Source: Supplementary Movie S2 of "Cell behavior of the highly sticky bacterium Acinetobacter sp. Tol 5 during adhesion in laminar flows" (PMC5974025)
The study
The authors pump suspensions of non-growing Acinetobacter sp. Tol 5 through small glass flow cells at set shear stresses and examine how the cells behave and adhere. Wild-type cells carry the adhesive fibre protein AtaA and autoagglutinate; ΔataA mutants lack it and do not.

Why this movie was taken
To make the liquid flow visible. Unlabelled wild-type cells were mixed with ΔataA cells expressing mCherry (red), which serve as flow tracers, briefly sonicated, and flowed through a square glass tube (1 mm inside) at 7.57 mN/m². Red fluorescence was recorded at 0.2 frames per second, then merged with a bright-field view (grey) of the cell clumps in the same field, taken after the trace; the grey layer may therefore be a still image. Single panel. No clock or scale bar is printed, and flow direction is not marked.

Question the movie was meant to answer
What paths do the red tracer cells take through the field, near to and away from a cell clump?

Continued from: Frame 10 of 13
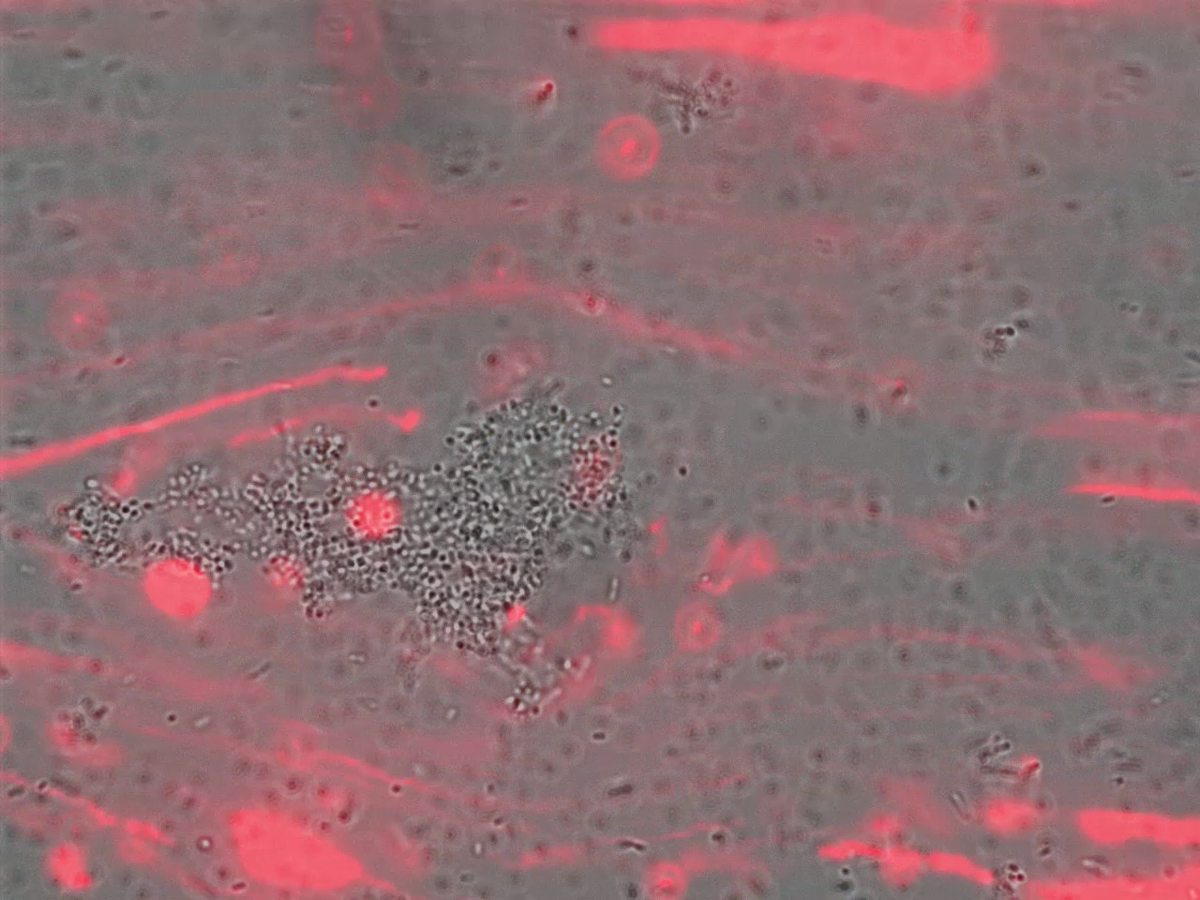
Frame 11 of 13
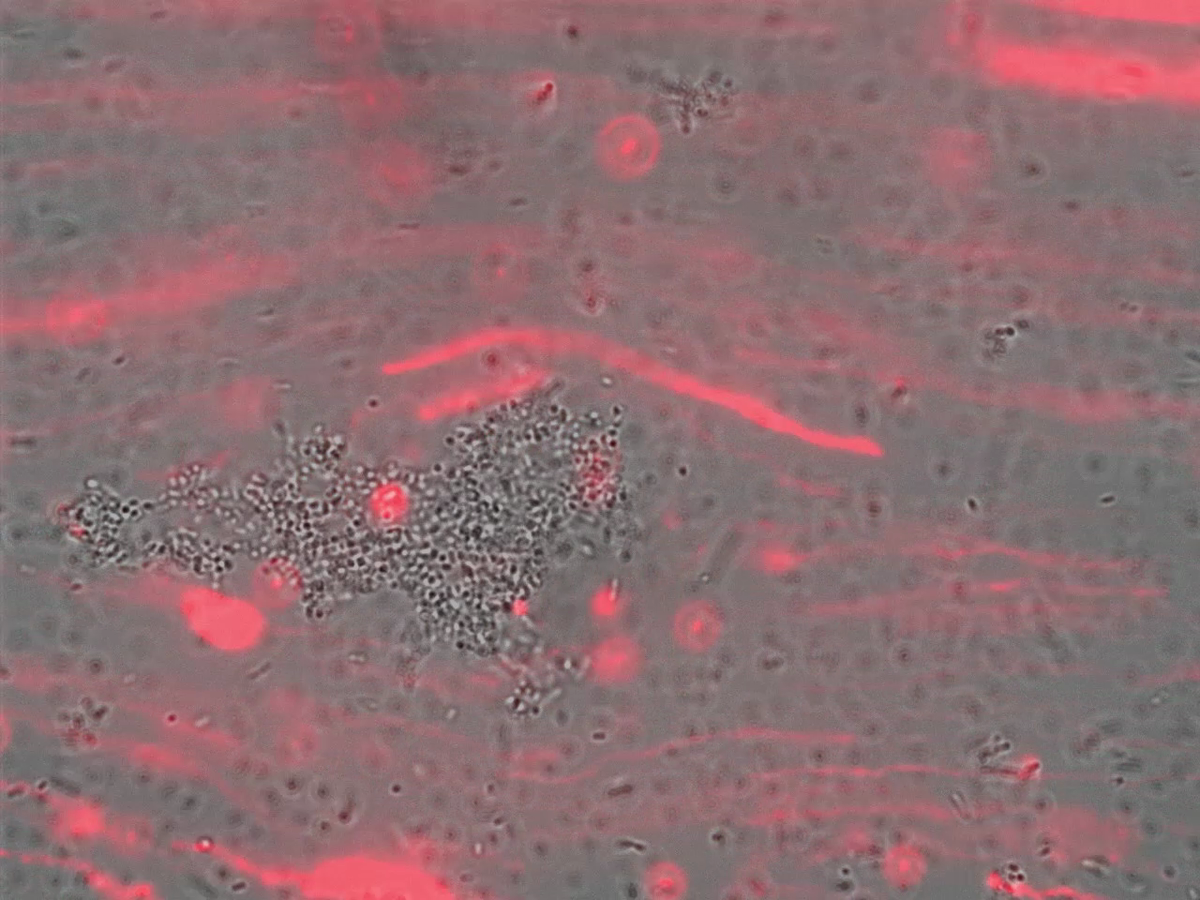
The large mCherry patch was not captured: it has left its resting place beneath the clump's neck and slid a short way downstream, drifting slightly outward with a faint trail behind it. Frame 10's halt was therefore a stall or brief contact, and slow liquid pushed outward by the widening AtaA-bound mass probably now carries it. The tracer in the neighbouring notch barely moves but has become ringed, suggesting a change of focus rather than firm burial among the cells.

Over the shoulder, two tracers resume from their last endpoints, and the outer one travels roughly four times as far, arching over and then inward beyond the broad end. The inner one hugs the surface, so speed falls steeply toward the clump, although a depth difference could contribute.

The bright cell or cells over the clump still move downstream but have turned slightly outward, and look smaller and sharper, probably nearing focus. The spot that arrived at the rear of the lower lobe stays within about a cell's width of its place, so it is lodged there or lies in almost still liquid. Other lee signals remain compact, with no closed loop.

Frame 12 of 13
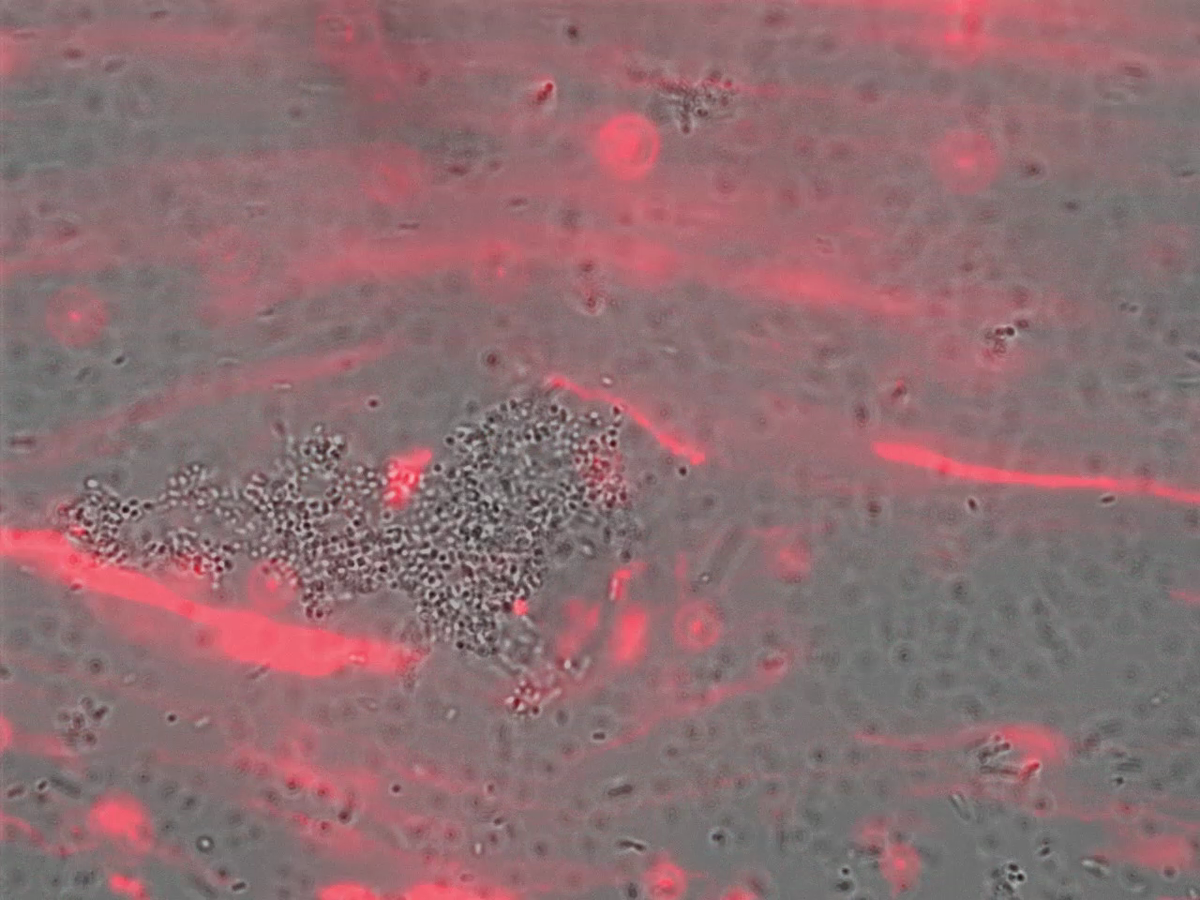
Liquid skirting the clump's lower flank still moves steadily, so the large mCherry patch stalled only locally. It has probably slid on again, now merged with a long, broad streak from a newcomer that passed under the narrow tip and reached almost to the lower tip, without entering the AtaA-bound mass. Which cells made which part of the streak cannot be separated.

Over the shoulder, both tracers resume at their last endpoints. The outer one leaves the field, while the inner one speeds up modestly and turns inward behind the broad end, as expected when cells leave the strongest drag. In the lee, two tracers remain near their earlier places while another rises obliquely further out, still with no closed loop.

The bright cell or cells over the clump have moved further outward, toward the upper edge, and stretched into an elongated group; loose, wobbling contact or slow flow above the clump could explain it. By contrast, the spot on the rear of the lower lobe and the ringed tracer in the lower notch both stay put. Liquid is still passing a short distance away, so retention is likelier for both, but nothing here shows that AtaA holds them.

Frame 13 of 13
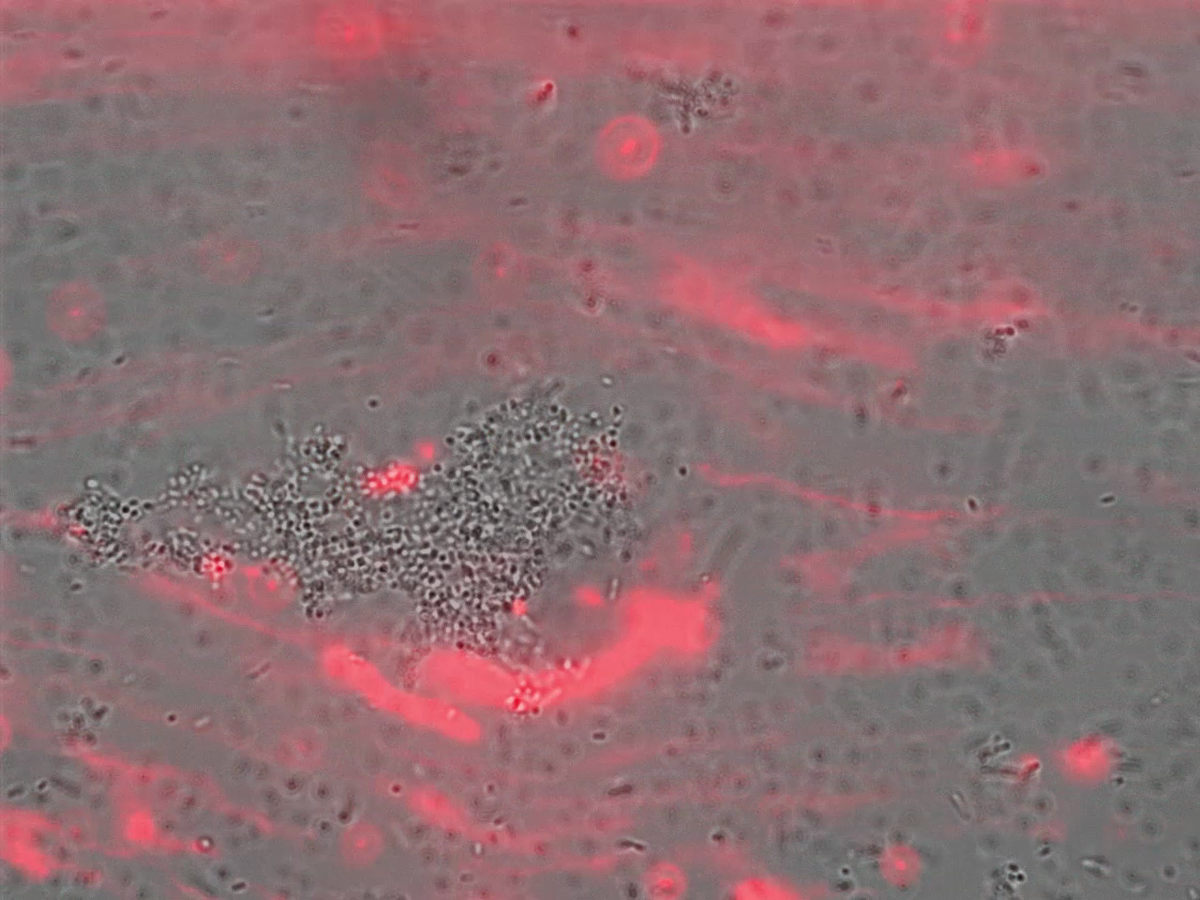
The liquid parts once more at the clump's lower tip, and two mCherry signals that were merged in frame 12 now probably follow separate routes. One resumes where the broad streak ended, wraps under the tip and climbs along the rear face into the lee, while the other, probably the formerly stalled patch, is steered outward along the lower flank. The inner trace is the longer of the two, so frame 11's fall in speed toward the clump is not a rule in this view. The inner cells may travel higher above the glass, or lee tracers may overlap and lengthen their streak.

The inner shoulder tracer resumes at its endpoint, straightens downstream and speeds up as it leaves the clump's drag.

The bright signal over the clump now appears as a cell group and a separate spot, shifted slightly upstream, which suggests wobbling attachment rather than simple drift. The spot on the rear of the lower lobe has now held for about 15 s, even as the broad trace sweeps past, and the ringed notch tracer still holds; another small mCherry group lies compactly on the neck's lower edge beside it. Across the movie, most tracers skirt the AtaA-bound mass, a few lodge on its sheltered edges, and no closed loop appears.

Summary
Wild-type Tol 5 cells, probably bound through AtaA, form a dense clump that acts as an obstacle in viscous laminar flow. ΔataA cells lack the fibre, so those that stay suspended mostly report the liquid's motion. At 0.2 frames per second, the 13 frames span about 60 s, assuming no recorded frames were skipped; many streaks resume where the last one ended, so each shows roughly 5 s of travel.

Successive traces show flow from the clump's narrow end to its broad end (frames 1–3, 0–10 s). Tracers divided at the narrow tip, bent around both flanks and converged downstream. Some slowed along the flanks or turned into the lee, where one cell scarcely moved from frame 2 to frame 5, while outer cells generally travelled faster. One large mCherry patch stalled beneath the neck (frame 10, about 45 s), then moved on by frame 11. Two tracers stopped at the clump's edge and stayed: one in a notch below the neck (frames 9–13) and one against the rear of the lower lobe (frames 10–13). In frame 13 (about 60 s), a broad trace wrapped behind the lower tip. The overall flow pattern persisted.

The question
Partly answered. Away from the clump, tracers follow smooth, nearly parallel paths. Near it, they part at the narrow end, arch around the flanks and bend inward beyond the broad end. Frame 11 shows this best: an outer arc lies beside a surface-hugging trace about a quarter as long. Frames 2, 5, 8 and 13 show tracers turning obliquely in the lee; no closed loop appears, though 5 s streaks could hide a small one. Most paths skirt the dense body, but one apparently crosses the sparse neck (frames 7–8).

Depth is unresolved, so passage over or under the clump cannot be separated from passage through it, nor slow liquid from proximity to glass. Bright-field was recorded afterwards, so the clump's outline at each moment is uncertain.

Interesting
1. A ringed ΔataA cell outside the clump is absent in frame 1, arrives in frame 2 and stays fixed for the remaining 55 s; another, fixed through frame 6, is gone afterwards. This suggests AtaA-independent, partly reversible attachment, or capture by unseen wild-type cells. The latter is less favoured, because AtaA joins cells mainly head to head and cells lacking that head domain stayed out of aggregates (PMC12459662). Confidence: high for the arrest, low for the cause. Test: flow ΔataA cells alone and locate arrested cells with z-stacks.

2. The bright cell or cells over the clump stay nearly fixed through frame 8, then shift inward and downstream, turn outward from frame 11 and move slightly back in frame 13. Loose tethering, a deforming clump or cell exchange could explain this. Confidence: moderate for movement, low for mechanism. Test: image differently labelled wild-type and ΔataA cells simultaneously in three dimensions, with AtaA-blocking antibodies.

3. Tracers repeatedly enter the lee and linger, and one lodged on the rear face although it lacks AtaA. Sticky wild-type cells should be caught there more readily; the study's Movie S1 shows clumps sliding around immobilised ones and stacking at their rear. Confidence: fairly high for slow tracers and rear stacking, lower that slow lee liquid causes it. Test: label wild-type cells and compare residence and capture at the front, flanks and lee across shear stresses.

